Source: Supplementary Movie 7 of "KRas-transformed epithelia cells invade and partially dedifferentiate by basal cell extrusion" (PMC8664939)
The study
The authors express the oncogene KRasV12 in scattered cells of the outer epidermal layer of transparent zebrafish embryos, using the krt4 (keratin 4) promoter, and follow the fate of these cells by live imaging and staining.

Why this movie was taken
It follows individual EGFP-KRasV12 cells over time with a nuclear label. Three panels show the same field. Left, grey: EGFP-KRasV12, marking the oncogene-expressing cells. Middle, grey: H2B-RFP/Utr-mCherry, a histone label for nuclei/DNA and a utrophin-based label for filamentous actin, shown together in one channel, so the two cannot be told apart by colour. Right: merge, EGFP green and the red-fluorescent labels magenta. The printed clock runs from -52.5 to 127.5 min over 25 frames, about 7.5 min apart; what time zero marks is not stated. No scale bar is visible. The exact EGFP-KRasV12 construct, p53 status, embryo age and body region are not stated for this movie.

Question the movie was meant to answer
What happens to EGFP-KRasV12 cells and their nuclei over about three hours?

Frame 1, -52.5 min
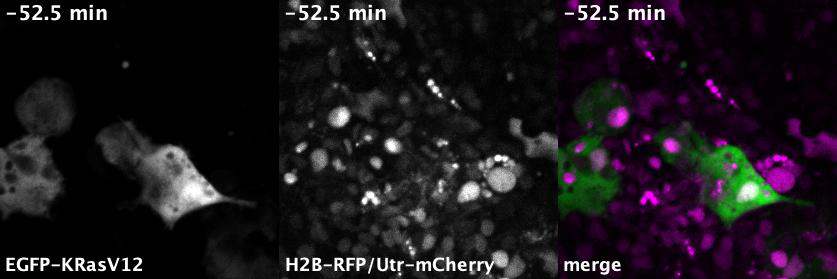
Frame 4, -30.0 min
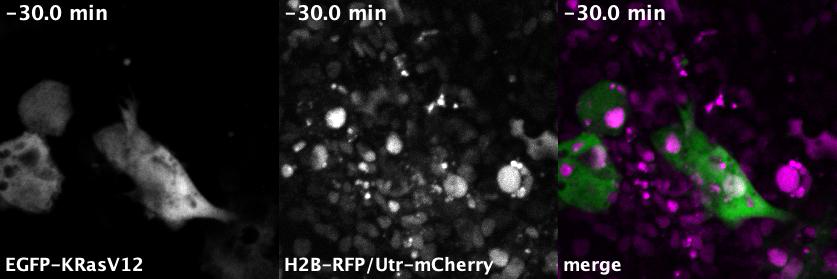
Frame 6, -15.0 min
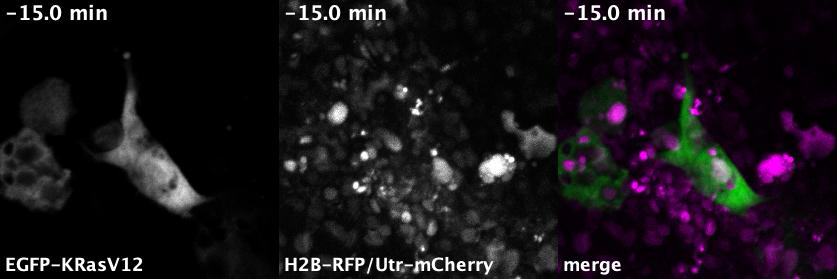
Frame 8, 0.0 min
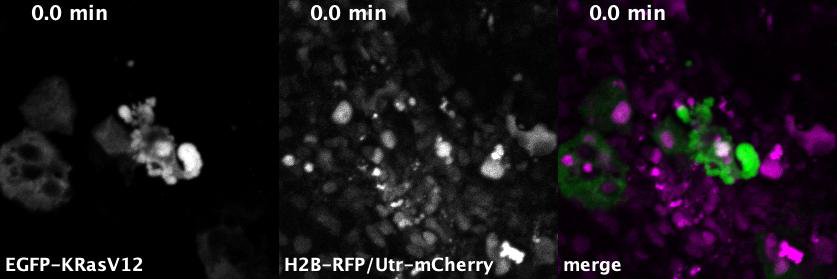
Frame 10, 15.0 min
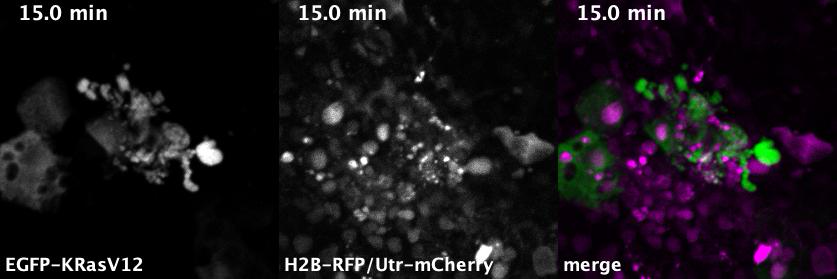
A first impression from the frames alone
Two inclusions flank the nucleus, close in on it before the collapse and appear still attached at 0 min. Seen: from about -37.5 to -7.5 min one punctum lies on each side of the nucleus along the cell's long axis. Both travel with the nucleus as it shifts and elongates, and their spacing appears to shrink as they come to lie against it. At 0 min small red-fluorescent spots still touch the condensed nucleus. Established: engulfed cargo and lysosomes are carried toward the perinuclear region, and lysosome rupture can cause cell death. Inference: the doomed cell may itself have eaten red-labelled debris, and delivery of that cargo to the cell centre may accompany or help trigger its death. Micronuclei or actin-rich structures are alternatives, and the spots could lie above or below the cell.

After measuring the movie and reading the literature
Cancer-gene skin cells carry red debris-like bodies
In one zebrafish skin cell carrying a cancer gene, one of two red bodies moved up to the nucleus before the cell broke apart, but a red body in a surviving neighbour also came very close to its nucleus, so this one film gives no evidence that the movement causes the death.

First, what could not be tested. There is no depth, no lysosome marker, one channel for nuclei and actin, and a single death. What the red bodies are, and whether they matter to the death, is therefore inference.

What is seen: the cell that breaks apart at time zero carries red bodies. Two can be followed for the 45 minutes before the collapse. The lower sits in a clear hole in the green cytoplasm, at 0.36-0.54 of its surroundings in frames 4-7. The upper sits in a shallower hole in 4 of 5 tested frames, and the hole is gone when it reaches the nucleus. A third red cluster dips in two early frames and then not, so the shallow dips are weak evidence of being inside.

One of the two approaches. The upper body's distance to the nuclear centre halves, from 29.7 to 13.9 pixels, and it touches the nuclear edge by frame 7. The lower stays at 19-25 pixels; its smaller edge gap goes with the nucleus stretching. They are truly opposite only from frame 4. At time zero spots lie against the condensed nucleus, but the upper one can no longer be told from nuclear signal.

Engulfed debris or lysosomal cargo fits best. The nucleus is rich in green and the bodies poor in it, which argues against micronuclei. Actin structures and out-of-plane debris remain open.

The movie offers one comparison. At the left edge, another EGFP-KRasV12 cell holds a red body in a deeper hole. Its gap to the nucleus widens from 17.5 to 23 pixels by frame 18, then falls to 3 by frame 21, and the cell is intact at the last frame, 30 minutes later. Against this reading: the doomed cell's body came closer (0 pixels), this survivor is cut by the field edge and briefly followed, and the automatic search found no near-nuclear cargo in any survivor until nuclei were placed by hand. So one survivor of three weakens a specific link; it does not exclude one.

The source paper uses the film to show that dying cells fragment and are eaten; no passage returned mentions inclusions in live KRasV12 cells, and Supplementary Fig. 2a omits the approach. Zebrafish surface epithelium taking up dying cells is known, as are phagosome transport to the nucleus and Ras-driven vacuoles. What is left is small: in one field, 2 of 4 KRasV12 cells hold red bodies in GFP-poor holes. None of the four other movies opened could test it.

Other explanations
1. Debris or phagocyte fragment above or below the cell (about 18%; more likely for U than L). For: no z; U's dip vanishes in frame 7; a third cluster dipped in 2 frames then did not. Against: L's dip reaches 0.36; U, L and the nucleus all shifted 15-17 px between frames 5 and 6 (frame registration shift only about 3 px).
2. Utrophin-labelled actin on macropinosomes (about 12%). For: Ras drives macropinocytosis; empty GFP voids are common. Against: L looks filled, not rimmed, at poor resolution.
3. Micronuclei or nuclear fragments (about 10%). For: H2B-RFP shares the channel; U is as bright as the nucleus. Against: nucleus is green-bright (about 1.2), puncta green-poor; present over 50 min before collapse.
4. Cell-shape geometry contributes to U's approach (about 50%; not exclusive of the others). For: cell narrows (minor axis 58 to 48 px; this outline also includes part of a neighbour) and nucleus elongates. Against: U's centre distance halves while L's is flat. No affine-shape test was run.
5. Tracking error for the whole U trend (about 5%): U is consistently bright and the fall monotonic.

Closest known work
PMC13522565 (opened by passages), nearest: zebrafish embryonic surface epithelium takes up apoptotic cells into phagosomes; it cites Hoijman et al. 2021 (not opened). Same: zebrafish outer epithelium as phagocyte. Differs: blastula/gastrula, no Ras, phagocyte death not the topic. Left as new: only the suggestion that KRasV12 epidermal cells at about 40 hpf hold such cargo (2 of 4 cells, one field).
PMC5719076 (opened): large phagosomes move persistently to the nucleus, small ones both ways, effective speeds 0.7-2.3 um/min. Same: perinuclear traffic. Differs: macrophages with beads; here about 0.2 um/min net, slower, at coarse sampling.
PMC4329815 (opened): Ras-driven macropinosome vacuoles and methuosis. Same: activated Ras, vacuoles, death. Differs: extreme vacuolation over days in culture; here the dying cell has few vacuoles and the more vacuolated neighbour survives.
PMC3485219 (opened by keywords): maturation of phagosomes with apoptotic-like cargo; no nuclear-position passage returned.
PMC10110399 (abstract only): Langerhans cells engulf axon debris in adult zebrafish epidermis.
PMC5712531 (abstract only): non-professional phagocytes including epithelium.

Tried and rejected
1. Symmetric closing-in: rejected; 1 of 2 puncta approaches, L's centre distance is flat.
2. Approach as a specific precursor of death: not supported; 1 survivor's cargo reaches 3 px. This is weakened by short follow-up, and U came closer (0 px).
3. Middle survivor, frame 18: a bright red body touches its nucleus, but green ratio is 0.86 and it appears in one frame; not counted.
4. Automatic search for near-nuclear void puncta in survivors gave 0 within 8 px, a result against my reading. Nucleus finding failed in many left-cell frames (it locked on the cargo), and in frame 20 it recorded 8.5 px. Hand-set nucleus positions gave 8.5, 3.0 and 4.0 px in frames 20-22. This was a targeted recheck, not blinded, and the other two survivors stayed at 0.
5. Third cluster as a clean out-of-plane control: not clean; it dips in frames 1-2.
6. Repeats in other movies: unsuitable.
7. Colour separation of the red labels: impossible in this file.

